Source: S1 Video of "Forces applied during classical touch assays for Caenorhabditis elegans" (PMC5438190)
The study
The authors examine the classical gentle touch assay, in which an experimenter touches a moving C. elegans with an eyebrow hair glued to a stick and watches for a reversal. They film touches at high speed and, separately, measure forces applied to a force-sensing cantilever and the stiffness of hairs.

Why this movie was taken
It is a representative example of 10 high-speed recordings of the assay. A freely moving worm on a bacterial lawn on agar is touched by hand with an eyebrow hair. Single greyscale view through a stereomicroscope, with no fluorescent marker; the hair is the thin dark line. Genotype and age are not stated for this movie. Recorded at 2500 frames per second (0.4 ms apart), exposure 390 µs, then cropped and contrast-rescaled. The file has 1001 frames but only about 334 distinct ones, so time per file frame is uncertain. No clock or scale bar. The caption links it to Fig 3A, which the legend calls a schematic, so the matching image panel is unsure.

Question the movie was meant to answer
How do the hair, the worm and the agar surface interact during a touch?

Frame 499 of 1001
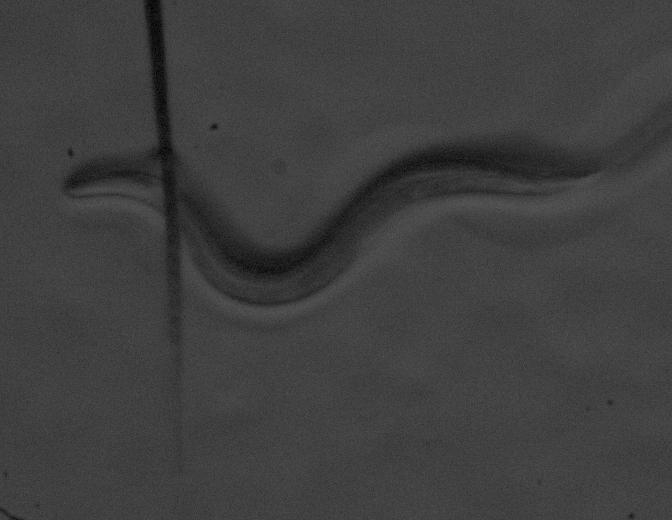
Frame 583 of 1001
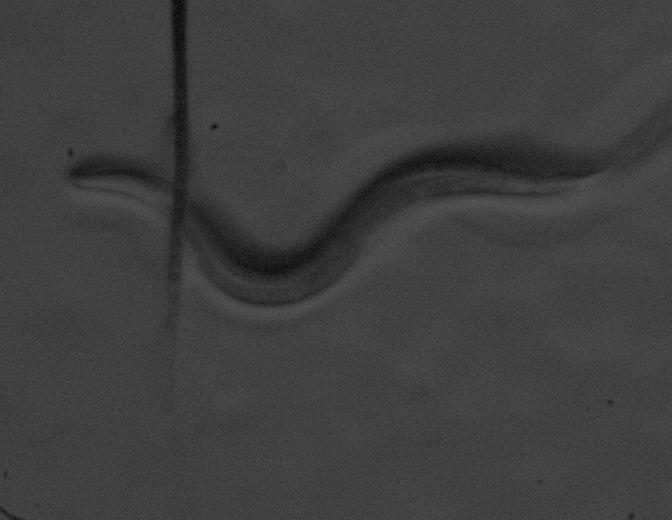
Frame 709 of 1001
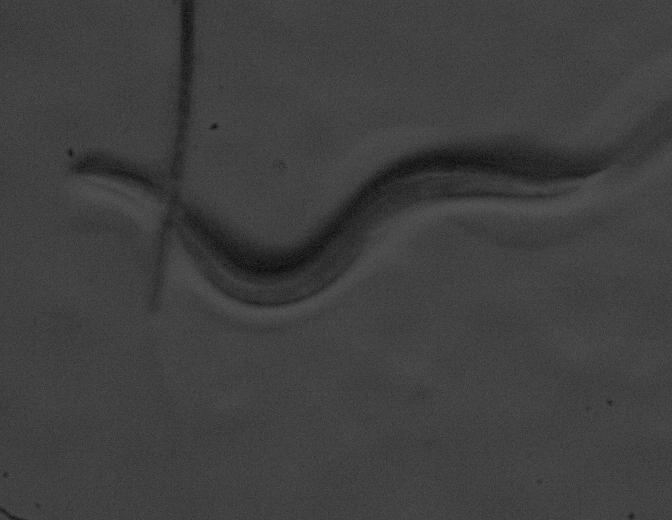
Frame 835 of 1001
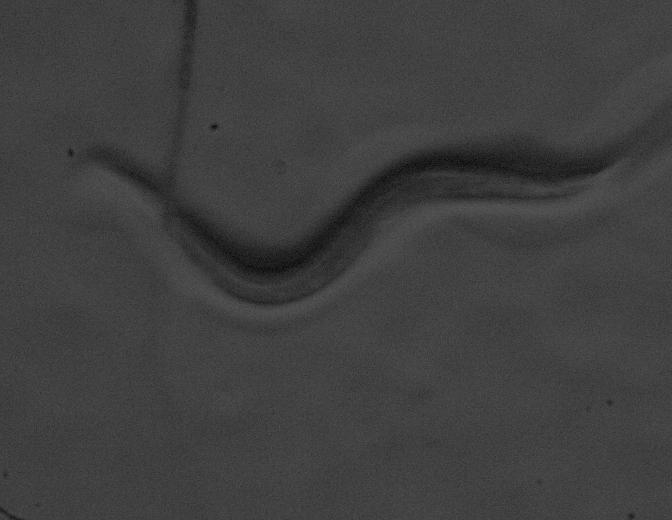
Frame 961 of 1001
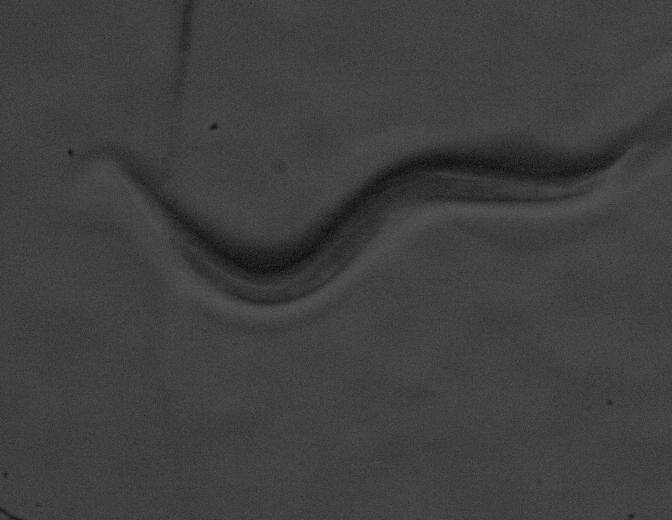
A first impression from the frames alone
The backward slide begins close to when the bridge lets go and speeds up as the hair leaves. Seen: forward slide stops by about frame 499, the peak separates around 543-571, a slow tailward slide is present by 583, and the slide is about twice as fast by 835 as the hair end reaches the neck. Established: touch receptor neurons respond at both onset and offset of mechanical stimuli. Inference: release of the load could matter in two ways, by letting a forward-pulled body recoil and by giving a second, offset stimulus that reinforces backward command. The later speed-up with a weakening hair is hard to explain by recoil alone. A delayed response to the earlier contact fits equally well, and one recording cannot separate them.

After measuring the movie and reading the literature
Touched worm slides backward in two steps
In one filmed touch, the worm began sliding backward while the hair was still stuck to it, first in a small slide strongest near the neck and then in a faster slide of the whole visible trunk whose timing fits a reaction to the earlier contact better than a reaction to the hair letting go.

This is one touch of one worm, with no second movie, no insensitive or paralysed control and no neural recording. The motion is measured; its cause is not tested.

The worm crawls forward while a hair lies across its neck. I straightened the trunk and tracked its internal texture. Planted shifts are recovered, background gives much lower correlation, and dust is still. Matching the source figure's time-stamped stills gives about 0.4 ms per file frame, so the movie lasts about 400 ms.

The backward slide is real, but richer than reported. The crawl slows by frame 204, then the trunk surges forward as the hair lifts the neck by 25-32 px. Motion changes sign at frames 461-474 in 4 of 4 bands, before the reported 499. The dark bridge is darkest at 522-534 and pulls away through 546-606, so the slide begins before visible separation.

The first phase peaks near 580 and is faster in front, by 0.031 px/frame (95% CI 0.025 to 0.042), and fades by about 650. The second rises from about 660 to 0.13-0.14 px/frame and is uniform, with a front-rear difference of 0.001 (-0.005 to 0.006). It then slows to about 0.09 as the hair end leaves, so 'speeds up as the hair leaves' holds only to about 850.

Is the first phase recoil? The test I could run gave a mixed answer. The anterior trunk lengthened about 2% during the pull and lost that by frame 606, as recoil predicts; but it kept shortening to about 2% below its starting length, which recoil alone does not predict. Slide onset also precedes the neck's peak height, and the hair moves about 15 px tailward. Recoil, hair drag and early muscle action probably mix.

The second phase looks active: uniform, against a hair drifting headward, and with backward travel (33-42 px) exceeding the forward travel during the pull (20-27 px).

Could release be a second stimulus? Touch neurons do respond to removal. But the nearest published result, PMC6435754, has a 0.2 s delay to peak; counted from separation this ends after the movie, while counted from the start of neck pulling it falls near frame 700, close to the acceleration. Optogenetic work ties fast reversal to intensity. An earlier offset from gradual thinning is not excluded. Delayed response to contact fits better than release.

The paper shows stills of this touch in Fig 3C but measures no worm motion.

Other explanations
Release as a second, offset stimulus. For: touch neurons depolarise on removal of a touch (PMC6692131; PMC6054533). Against: slide starts before separation in 4 of 4 bands; separation (about 218-242 ms) plus 0.2 s is 418-442 ms, after the movie ends; the speed-up at 660 would need 20-45 ms; the slide slows as the hair end leaves; 'Fast Reverse' tuned to intensity and 'Forward 6' to decreases (optogenetic). Thinning of the bridge before visible separation could be an earlier offset and is not excluded. About 10%.

Active reversal from the outset (about 465), held back by the hair and then freed. For: four bands change sign within 13 frames; trunk shortens below its starting length during phase 1, which passive recoil alone would not do. Against: slide dips near 650 while load is falling. About 30%.

Pure elastic recoil throughout. For: stretch and recovery. Against: overshoot, accelerating uniform phase 2. About 4%.

Hair drags the body tailward. For: 15 px tailward hair motion at 486-606, matching the front-weighted peak. Against: hair then moves headward while the trunk speeds up. Sole cause 3%; contributor to phase 1 about 45%.

Artefact of drift, focus or shading. Against: static dust, planted shifts, visible texture lines. About 2%.

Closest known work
Nearest: PMC6435754 (opened passages): optogenetic anterior touch-neuron activation decelerates worms, 0.2 s delay to filter peak. Same response; no hair, no contact mechanics, no release phase.
PMC5438190 (source, opened): same recording; hair mechanics, no worm kinematics.
PMC6054533 (opened passages): fast reversal tuned to stimulus intensity, one forward state to decreases; leans against release reinforcing reversal; optogenetic, seconds timescale.
PMC6692131 (opened passages): on/off touch-neuron responses and model; no behaviour.
PMC3970007 (opened passages): ALM/AVM stimulation evokes reversals; no release timing found.
PMC3703451 (opened passages): reaction time shortens with thermal stimulus strength.
PMC8827482 (opened passages): optogenetic head/tail stimulation; latencies given are instrument latencies.
PMC5575793: searched for release/offset words, no match.
Left as new: in one event, sub-millisecond timing of forward drag, backward onset before visible hair separation, and a front-weighted then uniform slide.

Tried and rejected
Direct matching to a frame-486 template fails beyond its +/-25 px search; chained short-lag shifts used instead. The apparent fall to 0.04 px/frame at the end was zero padding, replaced in a check. The call-20 bootstrap of the sign change hit its search bound and was dropped. Hair tracking below the worm fails after about frame 680. The reference curve distorts anterior lengths by up to 21% in the crawl and 11% in the surge but by 2% or less from frame 500 on; corrected in a check (a check crashed). A time base of 334 distinct frames was rejected. Three further searches found nothing on hair-touch release timing or hair-worm adhesion. No pixel size, so no micrometres.

